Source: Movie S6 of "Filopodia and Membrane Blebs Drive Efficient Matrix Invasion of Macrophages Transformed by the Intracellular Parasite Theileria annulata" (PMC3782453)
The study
The authors embed bovine macrophages infected and transformed by the intracellular parasite T. annulata (TaH12810 line, from Holstein cattle) in three-dimensional gels. They use live and fixed-cell microscopy to study cell shape, movement and the distribution of cytoskeletal proteins.

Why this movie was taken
It is part of the basic description of how infected cells behave inside matrigel, a basement membrane gel. No drug or fluorescent marker is mentioned for this movie. It is a single grey-scale transmitted-light panel; whether it is DIC or phase contrast is not stated. The related figure says its stills were taken 24 h after seeding. The caption gives 53 min of recording at 15 s intervals, played at 30 frames per second; the printed clock reads 09 min in the first usable frame and 53 min in the last. Scale bar 10 µm.

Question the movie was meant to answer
What do the outline and surface of an infected cell do over time in matrigel, and does the cell change position?

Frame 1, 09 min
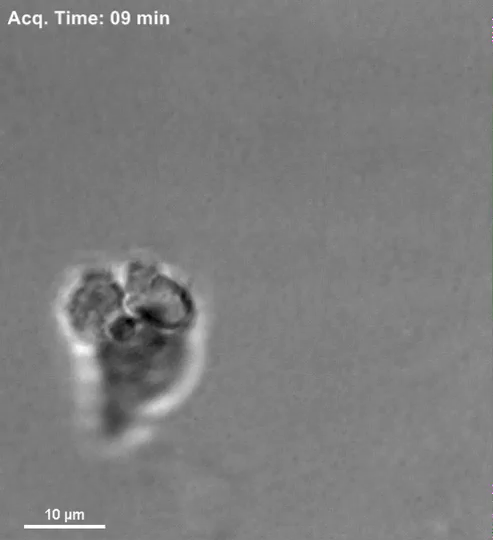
The macrophage here is a bovine cell whose cytoplasm carries the *T. annulata* schizont, a multinucleate parasite stage known from other work to keep its host dividing, surviving and invasive. It sits in matrigel, a dense, laminin- and collagen IV-rich mesh. To move through this, a cell can push out actin-driven protrusions, digest the matrix, or squeeze through using blebs. In other cells, blebs form when actomyosin contraction raises internal pressure and the membrane bulges where it detaches from, or breaks through, the cortex; actin then reassembles under the bulge and myosin retracts it. The recording tests whether the infected cell's surface behaves this way, and whether that carries the cell anywhere.

At 9 min the cell is already asymmetric, about 22 µm long: rounded lobes several micrometres wide, separated by deep clefts, crowd one end, while the darker body narrows to a blunt tip at the other. The smooth, bulging lobes suggest blebs and a contractile cortex, with the tapered end possibly a rear. One still cannot establish polarity or direction, nor exclude dying-cell blebbing or folded, actin-driven protrusions; growth and retraction of the lobes would help decide. Without a marker, neither schizont nor nucleus can be identified confidently.

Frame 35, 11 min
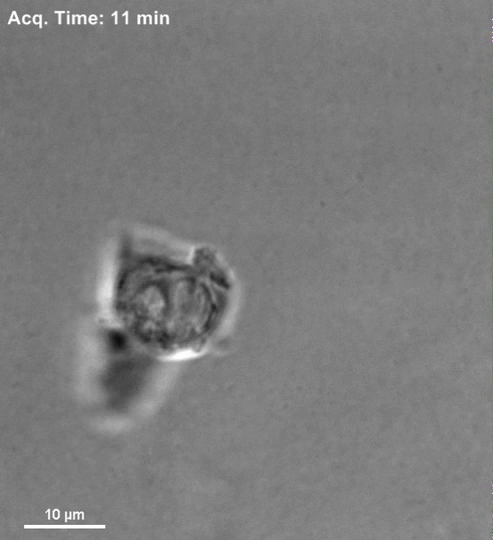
The infected macrophage is shifting its volume into one of its lobes while the others withdraw, the growth and retraction that the bleb reading needed. The lobes hold their size for about a minute; then, between roughly 10 and 11 min, one swells from about 8 to 13-14 µm across into a rounded, granular body. Its neighbour shrinks to a small dark remnant at the junction, and the tapered part narrows as its tip draws in by a few micrometres. Probably cortical contraction in the shrinking parts drives cytoplasm into the lobe whose cortex yields most easily, and the pause followed by fast filling suggests a sudden yielding rather than steady growth. The tapered end now looks more like a rear, and the cleft between the two parts could be a contractile neck or a tight spot in the gel.

A small, rough lobe on the far shoulder of the swollen part suggests new protrusion there. The bulk has shifted several micrometres, but tilting through the focal plane could exaggerate this, so net migration is unproven. The ordered transfer makes dying-cell blebbing less likely, without excluding it.

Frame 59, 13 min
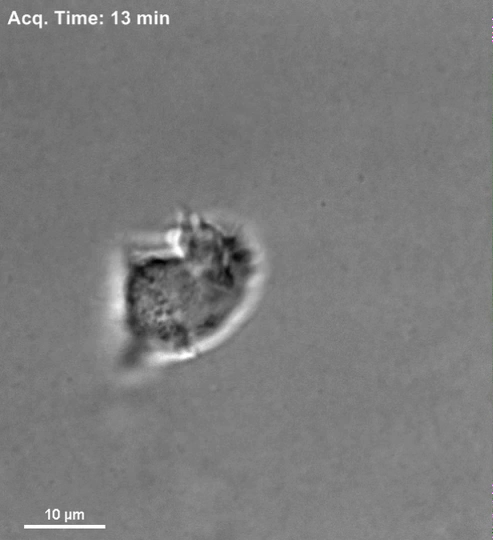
The infected macrophage is emptying its tapered end into the main body while it builds a rough protrusion on the opposite shoulder, so the rear-and-front reading gains support. The trailing part shortens by about 6-7 µm to a small stub, mostly within the first minute, probably as actomyosin contraction squeezes its contents through the neck. Some of that apparent speed may come from a focus change.

The small shoulder lobe spreads to roughly 8-9 µm across with spiky, folded edges. Pressure alone would tend to give a smooth dome, so actin polymerisation probably shapes this protrusion as ruffles or short spikes. A crumpled, retracting bleb is less likely because the region is growing. The bleb-only picture suggested earlier therefore looks too simple: contraction and actin-driven protrusion may work together.

A thin finger on the other shoulder comes into view around 12 min, then fades, by retraction or by leaving focus. The leading side advances about 3 µm, but the main body barely shifts, so this is mostly reshaping, not yet clear migration.

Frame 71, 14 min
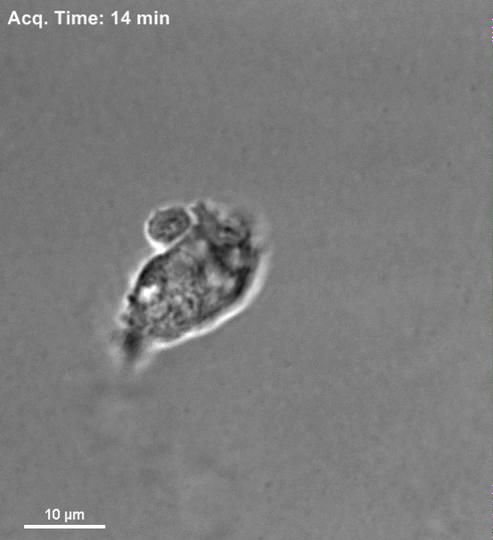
The infected macrophage rounds part of its ruffled front into a bleb-like lobe, so the same region seems to switch between two kinds of protrusion. A faint, folded extension at the edge of the rough cap curls out over the cleft, then becomes a smooth ball about 5 µm across within roughly a minute, a speed that suits pressure-driven swelling. Probably a weakly anchored stretch of cortex gave way and cytoplasm flowed in: the ball is granular, whereas in other cells fresh blebs often start out clear. A ruffle rolling up on itself, or an existing lobe tilting into focus, could look similar. The bright line at its base may be a narrow neck or simple overlap, so shedding cannot be claimed.

Beside the ball, the rough front persists. The body narrows slightly and the rear stub stays in place instead of retracting further, so the cell reshapes without a clear advance.

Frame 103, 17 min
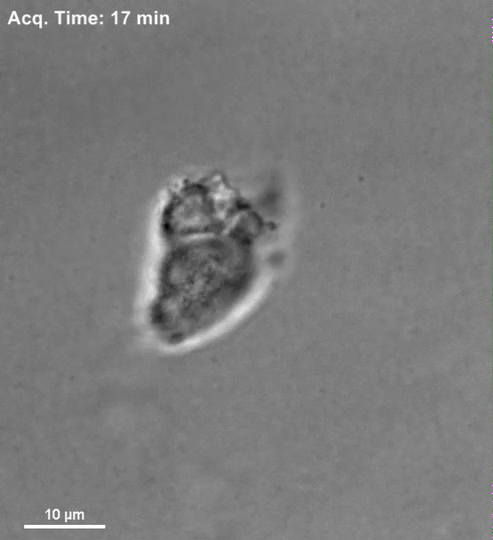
The infected macrophage is now building a broad front while drawing in its rear, the first sign that the two ends may be working together. The granular ball disappears within about a minute, giving way to a knobbly cap with no separate fragment left behind, so it was probably a short-lived bleb taken back into the cell. The cap then fills into a lobe about 7 µm long, edged with small knobs and spikes. Cytoplasmic inflow plus actin assembly would explain this mixture better than pressure alone.

Small rounded bulges on the flank come and go within about a minute, as blebs would. The rear stub persists at first, then is absorbed into a rounded end by about 17 min, probably by actomyosin contraction.

Front and rear have each shifted roughly 4-5 µm the same way, although focus changes blur these limits. A crease separates lobe from body near the earlier cleft; it could be a cortical constriction, a narrow gap in the gel or overlap. Sustained migration remains unproven.

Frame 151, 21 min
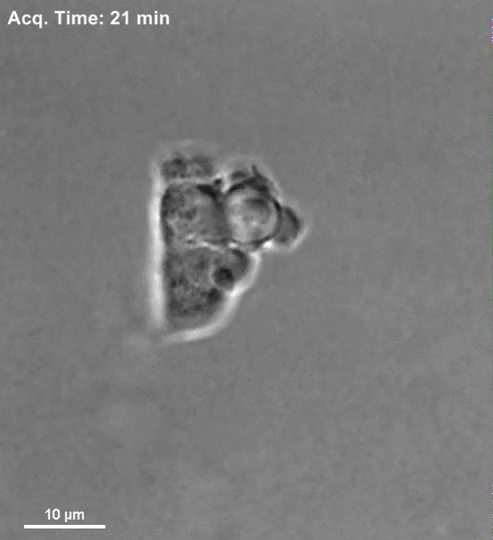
The infected macrophage now pushes out two protrusions at once and feeds them from its shrinking rear, so its advance is split between directions. The front first stays ruffled, with thin, filopodium-like spikes on its flank at about 18 min. Near them a rounded lobe appears around 19 min and swells to about 6-7 µm across, tipped by a smaller lobe. Pressure-driven inflow through actin-weakened cortex would explain this rounding of a rough, probably actin-driven area. Meanwhile a narrow, grainy stub grows from the original front and broadens into a blunt cap.

The rear compartment shrinks from about 13 to 10 µm long, as contraction forcing cytoplasm forward would predict. Its crease stays within about 2 µm of the same place, fitting a gel constriction, but it blurs and re-forms, which favours a changing cortical fold. The opposite flank straightens, perhaps under cortical tension or against stiffer matrix.

Front and rear shift only about 2 µm further, so reshaping still outpaces migration.

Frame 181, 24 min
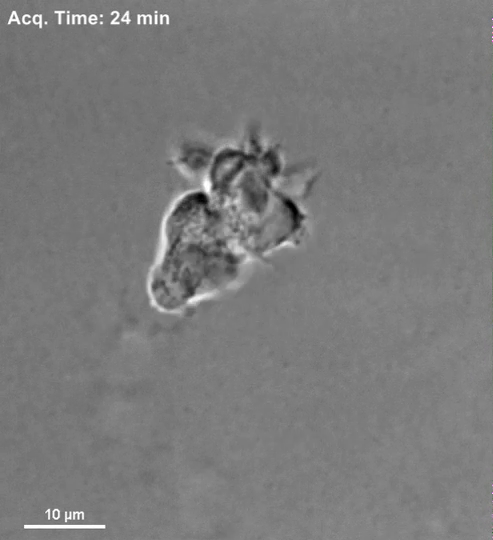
The infected macrophage now abandons one of its two competing fronts and commits to the other. The original front's blunt cap shrinks from about 21-22 min and leaves a smooth shoulder, while the side lobe keeps its bulk and grows a crown of folds, spikes and thin pointed sheets a few micrometres long. Pressure may have inflated this lobe, but actin assembly probably shapes the new edge. The spikes sharpen mostly in the last minute as focus improves, so their growth rate is uncertain. A blurred, spiky patch across the cleft is probably another protrusion, though its attachment is out of focus.

The rear narrows to a rounded tail and its tip draws in by 2-3 µm, as actomyosin contraction would predict. The crease gives way to continuous granular cytoplasm, which favours a changing cortical fold over a fixed gel constriction. The straight flank bends at the same time. The main front advances about 3 µm, excluding spikes, so polarity looks clearer, but sustained migration still needs confirmation.

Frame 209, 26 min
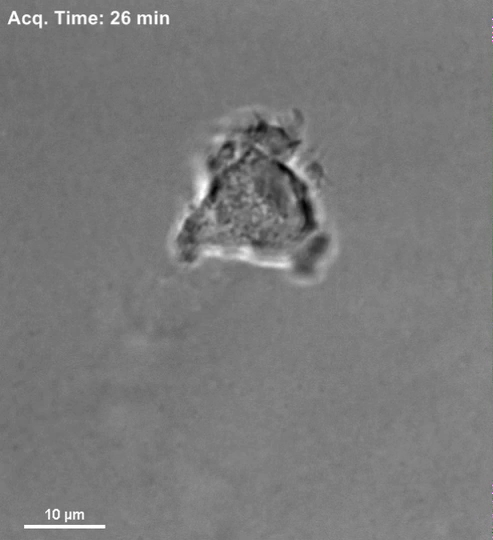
The infected macrophage now empties most of its rear into the main body, giving the clearest evidence so far that its bulk moves. The broad rear first narrows to a tail about 4 µm wide while the body fills out with granular cytoplasm, then shortens to a small corner stub. Its tip draws in by 6-7 µm and the crown advances roughly 2-3 µm, so contraction outpaces extension and the cell becomes compact. Actomyosin squeezing probably drives the flow. The smooth, nearly straight rear edge between two corners suggests cortical tension, perhaps held by gel attachments there.

A rounded bulge swells on the flank to about 4-5 µm and then shrinks, as a bleb would, though focus changes alter its appearance. Meanwhile the opposite rear corner grows spikes and then a rough lobe about 5 µm long, probably involving actin assembly. This side protrusion weakens the earlier claim that the cell had committed to one front: the bulk has shifted, but persistent directional migration remains unproven.

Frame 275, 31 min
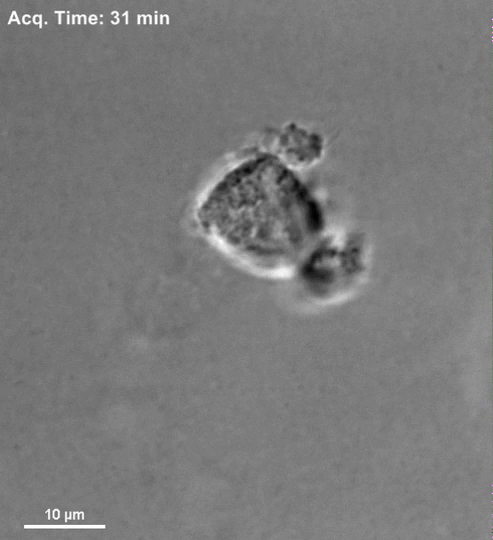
The infected macrophage now appears to shift its main outgrowth from the crown to the corner lobe, without carrying its body far. At the opposite corner, granular cytoplasm bulges through a neck at about 27 min, then merges with the body. That corner shrinks, briefly swells again beside a smooth round bulge about 4 µm across, and ends blunt, drawn in by roughly 5 µm. The bulge is gone within about a minute, as expected of a bleb.

Meanwhile the crown spreads and spikes, then gathers into a knobbly ball about 5 µm wide, and the corner lobe enlarges to about 8 µm, mostly in the last minute. Contraction probably redirects cytoplasm there, while its rough outer edge suggests actin assembly; focus shifts blur its true growth.

A faint strand running back from the shrinking corner could be a retraction fibre or a track in the gel. The body's centre moves only 1-2 µm, so polarity looks changeable and persistent migration remains unproven.

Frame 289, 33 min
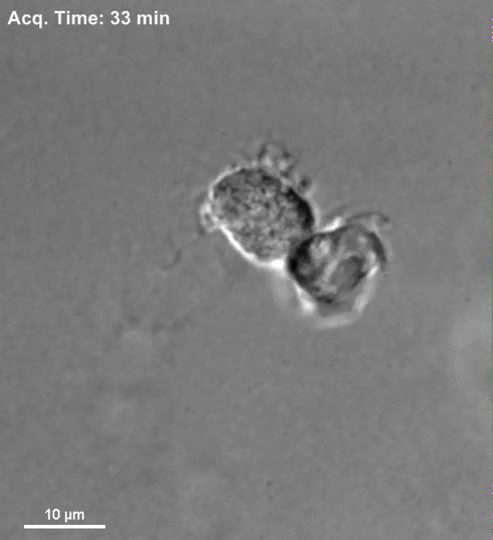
The infected macrophage now feeds its corner lobe while the main body tightens, strengthening the case that this lobe has become the leading part. The lobe grows from about 8 to 11-12 µm across, while the body contracts from a broad wedge to a smaller oval. Probably cortical contraction drives cytoplasm through the constriction between them, although focus also moves toward the lobe. Its folds and thin curved fringe suggest actin-built sheets; the smooth oval inside could be a nucleus, a vacuole or a fold.

The old crown breaks up into rounded beads 1-3 µm wide that rearrange within a minute, then dwindles to an irregular remnant. This fits a cluster of small blebs better than actin ruffles alone, so the knobbly ball at 31 min was probably already blebbing.

Behind the opposite corner, which draws in 1-2 µm, the faint strands sharpen, making retraction fibres more plausible without excluding tracks in the gel. The cell's bulk shifts toward the lobe, but the body's centre barely moves.

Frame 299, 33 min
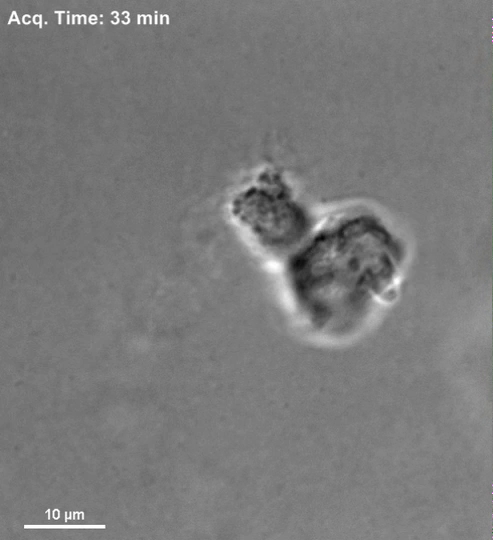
The infected macrophage now pours its contents into the corner lobe, which becomes the larger part of the cell within about a minute. The old body shrinks from roughly 13 to 10 µm long and its far end draws in about 3 µm, while the lobe swells to about 14-15 µm and its outer edge advances 2-3 µm. The junction between them hardly moves, so cytoplasm probably flows through a stationary neck, driven by actomyosin contraction behind it. A gel pore or a contractile ring could hold that neck. The unequal exchange argues against cytokinesis.

The emptying body turns from smooth to knobbly, as expected if membrane wrinkles or small blebs form while volume falls. The lobe's folds flatten into a rounder outline, suggesting pressure-driven filling, and a bulge about 2 µm wide appears on its edge, perhaps a bleb. The smooth oval inside loses its outline, making a fold more likely than a nucleus. A focus shift exaggerates some of these changes, but the bulk has moved forward.

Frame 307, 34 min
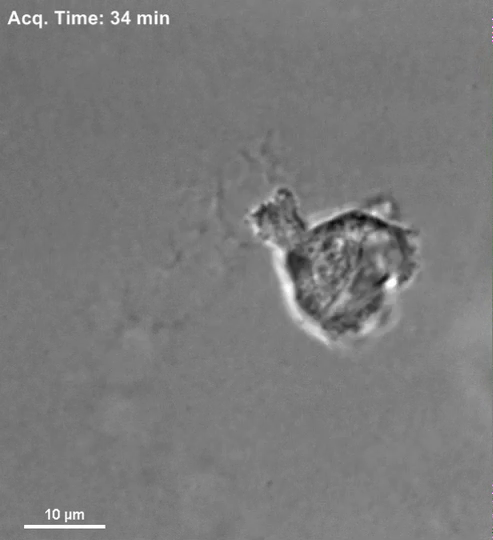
The infected macrophage keeps draining its old body into the lobe, and the lobe now roughens at its leading edge. The rear shrinks from about 10 to 7 µm long and its far end draws in about 3 µm, while the neck stays put, as contraction behind a fixed constriction would predict. Its angular, knobbly outline suggests wrinkling membrane, possibly held at a few attachment points. A dark body about 3 µm wide appears briefly beside the neck; it could be dense cytoplasm squeezing through or a fold.

The small edge bulge disappears within about half a minute, fitting a bleb. The smooth front then gains knobs, a frilled margin and a folded flap, so actin assembly probably follows the pressure-driven filling. Sharper focus adds to this change, and the front gains only about 1 µm.

Faint strands also emerge with focus, scattered well behind the cell rather than joined to one corner. A residue trail or altered gel is therefore as plausible as the retraction fibres favoured earlier.

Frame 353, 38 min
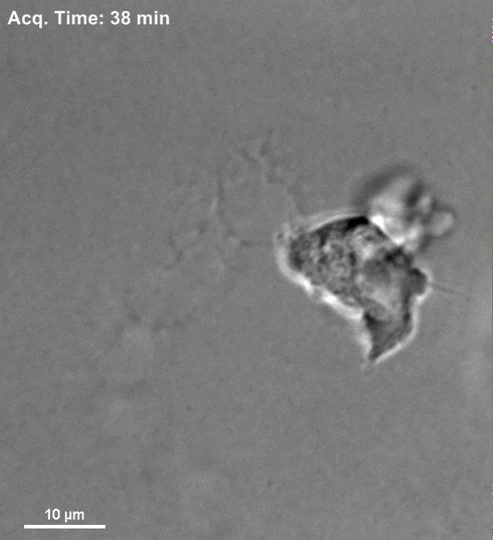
The infected macrophage finishes drawing its old body into the former corner lobe, then divides its outgrowth between two new directions. Between 34 and 36 min the rear shrinks to a tapered corner near the former neck, its tip moving in about 4 µm; contraction probably drives this. Losing the neck fits the rear emptying through it, but cannot separate a gel pore from a contractile ring. The straight trailing flank suggests cortical tension.

Knobs, a short finger and then a broad bulge appear along the leading side, and by 38 min one lobe is pointed and roughly 6 µm long. The opposite shoulder's ruffled cluster becomes rounded beads, then a bulky cluster about 10 µm across within the last minute, as blebs would. It lies out of focus, so growth into depth and apparent enlargement are hard to separate. A thin, straight spike about 5 µm long probably contains actin.

The strands stay fixed as the rear leaves, one reaching toward its corner, so residue, retraction fibres or altered gel all remain possible. The bulk has moved forward, but its direction is again divided.

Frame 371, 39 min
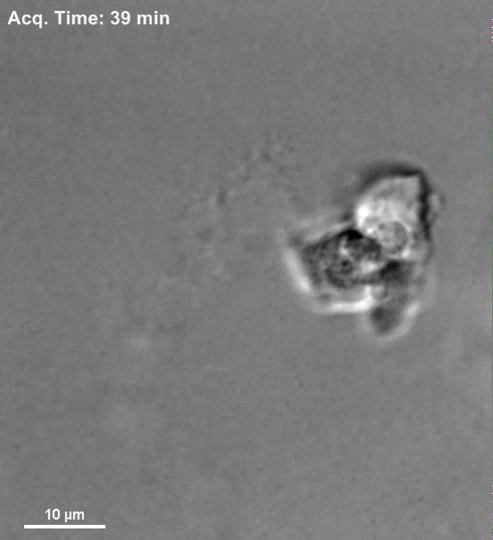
The infected macrophage now withdraws its pointed lobe and puts more of itself into the shoulder cluster, so the two-way split begins to resolve. The pointed lobe first narrows to a finger, then shortens by about 3 µm into a blunt stump, while the rear edge moves in about 2 µm and straightens. Actomyosin contraction probably drives both. The cluster's beads give way to one broad lobe about 9-10 µm long, with a smaller bulge persisting beside it. Its angular, straight edge suggests cortical tension or resistance from the gel, rather than a freely swelling bleb.

The spike disappears as a smooth bulge about 3 µm wide forms near its base, then shrinks within the minute, as a bleb would. A round profile at the body-lobe junction could be an organelle, a vacuole or an overlying bleb.

Focus moves toward the cluster and away from the strands, so their fading is not loss, and the cluster's growth is uncertain. The cell may be turning into depth, but steady migration is still not shown.

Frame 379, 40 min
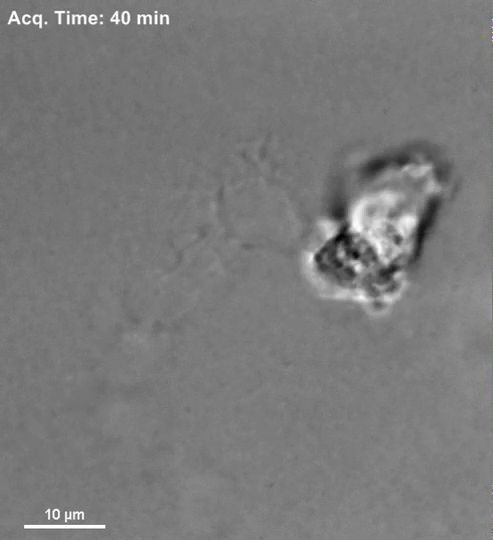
The infected macrophage now resolves its split direction: it collapses the pointed lobe's stump and shifts its bulk into the shoulder lobe. Within about a minute the stump breaks into two knobs about 2 µm wide, which merge into a small, knobbly remnant, shortening by about 3 µm. The dark body also shrinks, its rear edge moving in about 2 µm, while the shoulder lobe's far corner advances 2-3 µm. Actomyosin contraction probably drives this transfer. The lobe's straight edges meet at a sharp corner before its tip roughens, so actin may assemble after filling, though the tip is out of focus and its growth uncertain.

The round profile at the junction gives way to grainy texture, favouring an overlying bleb or fold over a persistent vacuole.

The strands return with focus as a branching network, unmoved, with some reaching toward the receding rear. That supports material left behind by the cell, without excluding altered gel. Front and rear now shift together, but only over a short distance.

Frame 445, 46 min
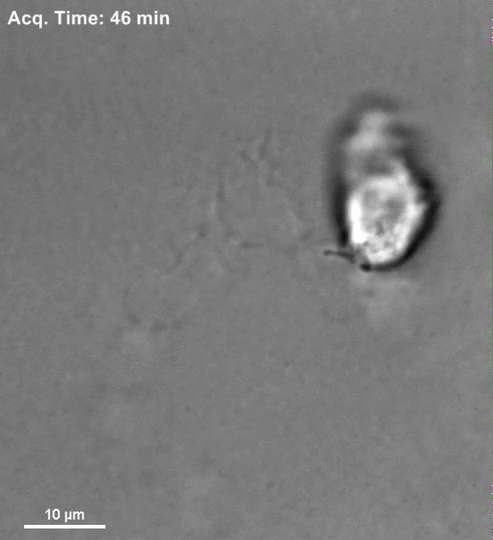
The infected macrophage now pulls in the last of its old body and pushes its bulk into the new front. Retraction comes first: within about a minute the dark rear smooths into a rounded cap, and by about 42 min only a small knobbly, spiky tuft remains, then a blunt nub. The rear edge has moved in about 5 µm and then holds still, as if contraction had spent itself or the rear were anchored; the network of strands reaches up to this corner, so anchorage there is plausible.

The front meanwhile abandons its sharp corner. It passes through ruffled and knobbly stages, with round bulges at 45 min, and ends as one narrower lobe on the neighbouring shoulder, probably through mixed blebbing and actin assembly. It extends roughly 3-6 µm, but lies out of focus.

A thin strand about 4 µm long stands out from the rear toward the unmoved network at 46 min. At 44 min, in similar focus, only short spikes stood at this corner, and the rear has not withdrawn since. A retraction fibre lengthens as the rear pulls away, so a new, probably actin-based spike fits better, although a folded edge or a fibre tilting into the plane remains possible. The cell's centre shifts about 4 µm, mostly early on, so displacement is real, but its direction still turns.

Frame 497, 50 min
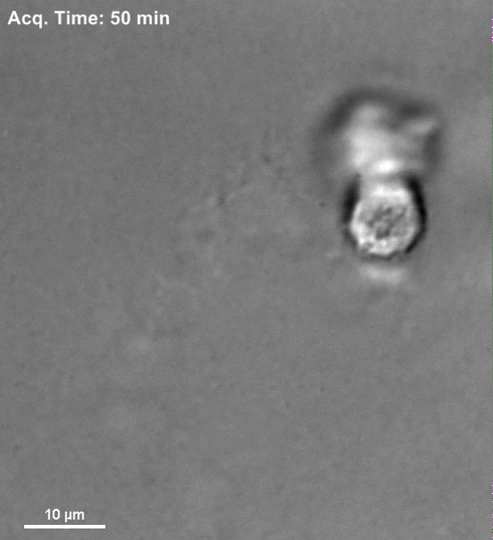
The infected macrophage repeats its earlier cycle of filling a front lobe from a contracting rear. The thin strand at the rear disappears from view almost at once as the focal plane shifts, and it is still missing when the network behind is sharp again at about 47-48 min, so it was probably retracted or detached rather than just blurred. Until about 49 min the rear stays a broad oval and barely advances. Short stubs, rough spikes and a small rounded bulge come and go along its edge, perhaps membrane folds, small blebs or points still held by the gel.

Then, within about half a minute, the rear compartment tightens into a smooth round body about 9-10 µm across, which later turns angular, while the front swells and then gains a side bulge. Actomyosin contraction probably drives cytoplasm forward through the waist that reappears between them, set by a gel gap or a cortical ring. The abrupt change after minutes of little movement suggests that something yields, either cortex at the front or a hold on the rear.

The lobe lies in another plane, so blur inflates its roughly 16 µm width and hides its protrusion type. The rear edge moves in only 1-2 µm: the cell is probably pushing into depth, but this is mainly transfer of volume so far. The network behind stays put.

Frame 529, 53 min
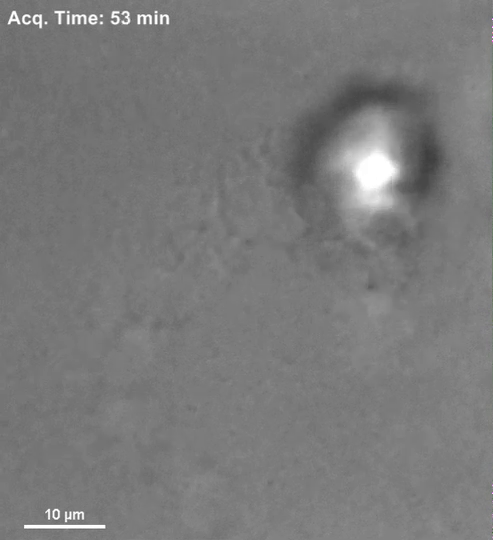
The infected macrophage empties its rear compartment and withdraws it from the plane, completing the cycle begun before 50 min. The rounded rear first narrows from about 10 to 7 µm and turns pointed. By about 51 min it is a blurred stub roughly 4-5 µm wide, and by 52 min it has merged with the body. Actomyosin contraction probably squeezes its contents through the waist. The waist vanishes too, so this still cannot separate a gel gap from a cortical ring.

The old network stays visible while the whole cell becomes a soft, rounded blur, so focus drift alone is unlikely and the cell has probably moved into depth. Its front gains little sideways; the bright centre is an out-of-focus effect, not an organelle.

Fine, wrinkled strands now lie where the rear just was, strengthening the residue idea, although gel remodelled by the cell could look similar. The cell thus changes position through repeated front filling and rear withdrawal, along a turning path. Which motors and adhesions drive this remains untested here.

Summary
The infected macrophage moves through the matrigel by repeatedly filling a front lobe with cytoplasm and emptying its rear. Actomyosin contraction probably supplies the pressure, and actin assembly probably shapes the new edges. Between 9 and 17 min the cell moves its contents into one lobe, builds a ruffled front and absorbs its tapered tail. From 18 to 31 min it forms competing protrusions, favours one, empties its rear by 26 min and then favours a corner lobe. At 33-36 min that lobe fills through a stationary neck as the old body drains. The cell splits its outgrowth again at 38 min, resolves it by about 40 min, and pulls in its old rear by about 42 min. After a pause at the rear, a last filling and emptying cycle (49-53 min) takes the cell out of focus, probably into depth. The big transfers are abrupt: the lobe at 10-11 min and the waist at 49 min form in under a minute after quieter periods. Smooth bulges that vanish within about a minute behave like blebs, which in other cells retract over about 1-2 min [PMC4632591]. Ruffles, knobs and spikes occur in the same regions, so blebbing alone does not explain the surface. *Theileria*'s contribution is not visible.

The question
The movie answers clearly that the surface is remodelled continually and the cell changes position. Between the 9 and 53 min frames the cell's centre shifts about 37 µm, more than its starting length, a net 0.8-0.9 µm per minute along a turning path. Faint background features hold still from about 13 min onward in matching focus, so stage drift cannot explain the displacement after that. The focal plane itself cycles about every two minutes, so some fading and sharpening is optical. Some bulges still vanish within one focus phase (31 and 33-34 min), and the transfer at 33-34 min remains when matching phases are compared, so these are real. The cell is blurred at the end even when the strands behind it are sharp, which supports movement into depth without measuring it. Mechanism is answered only partly: contraction, blebs and actin protrusion are inferred from shape and timing. This is one cell: another in matrigel (Movie S5) protrudes for 54 min yet ends only about 4 µm from where it began, so vigorous protrusion need not give displacement.

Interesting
1. Strands remain where the cell had been (36, 40 and 53 min). The ground they later cover beside the cell's early position is blank at about 13 min, in matching focus, before the cell reaches it. The strands there are therefore probably made or left by its passage rather than older tracks in the gel. In other migrating cells, retraction fibres are left in the wake [PMC9786993]; shed membrane and gel remodelled by the cell remain possible. I am confident that they stay put and appear after the cell has passed, but unsure what they are. Imaging labelled membrane together with fluorescent laminin or collagen IV would separate these.

2. At 33-34 min the old body shrinks while the lobe fills and the neck barely moves. The neck could be a gel pore, which might limit passage of the nucleus or schizont, or a contractile ring. I am confident of the transfer, but not of what holds the neck. Myosin-II, nuclear and schizont markers with labelled gel would help, as would blebbistatin or local cutting of the neck.

3. The same region switches between ruffles and rounded lobes, and the front is reselected (21-24, 31-33 and 38-40 min). Local cortical strength may decide direction. In separate labelled recordings of this line (Movies S10 and S12), the frilled, spiky lobe beyond a neck is about three times brighter for actin-GFP or Lifeact than the smooth body, which fits actin-built ruffles here, although those cells are not this one. I am moderately sure of the switching; the cause is a guess. F-actin and membrane imaging in 3D, with Arp2/3 or ROCK inhibition, could test it. Comparison with parasite-cured cells would test *Theileria*'s role.

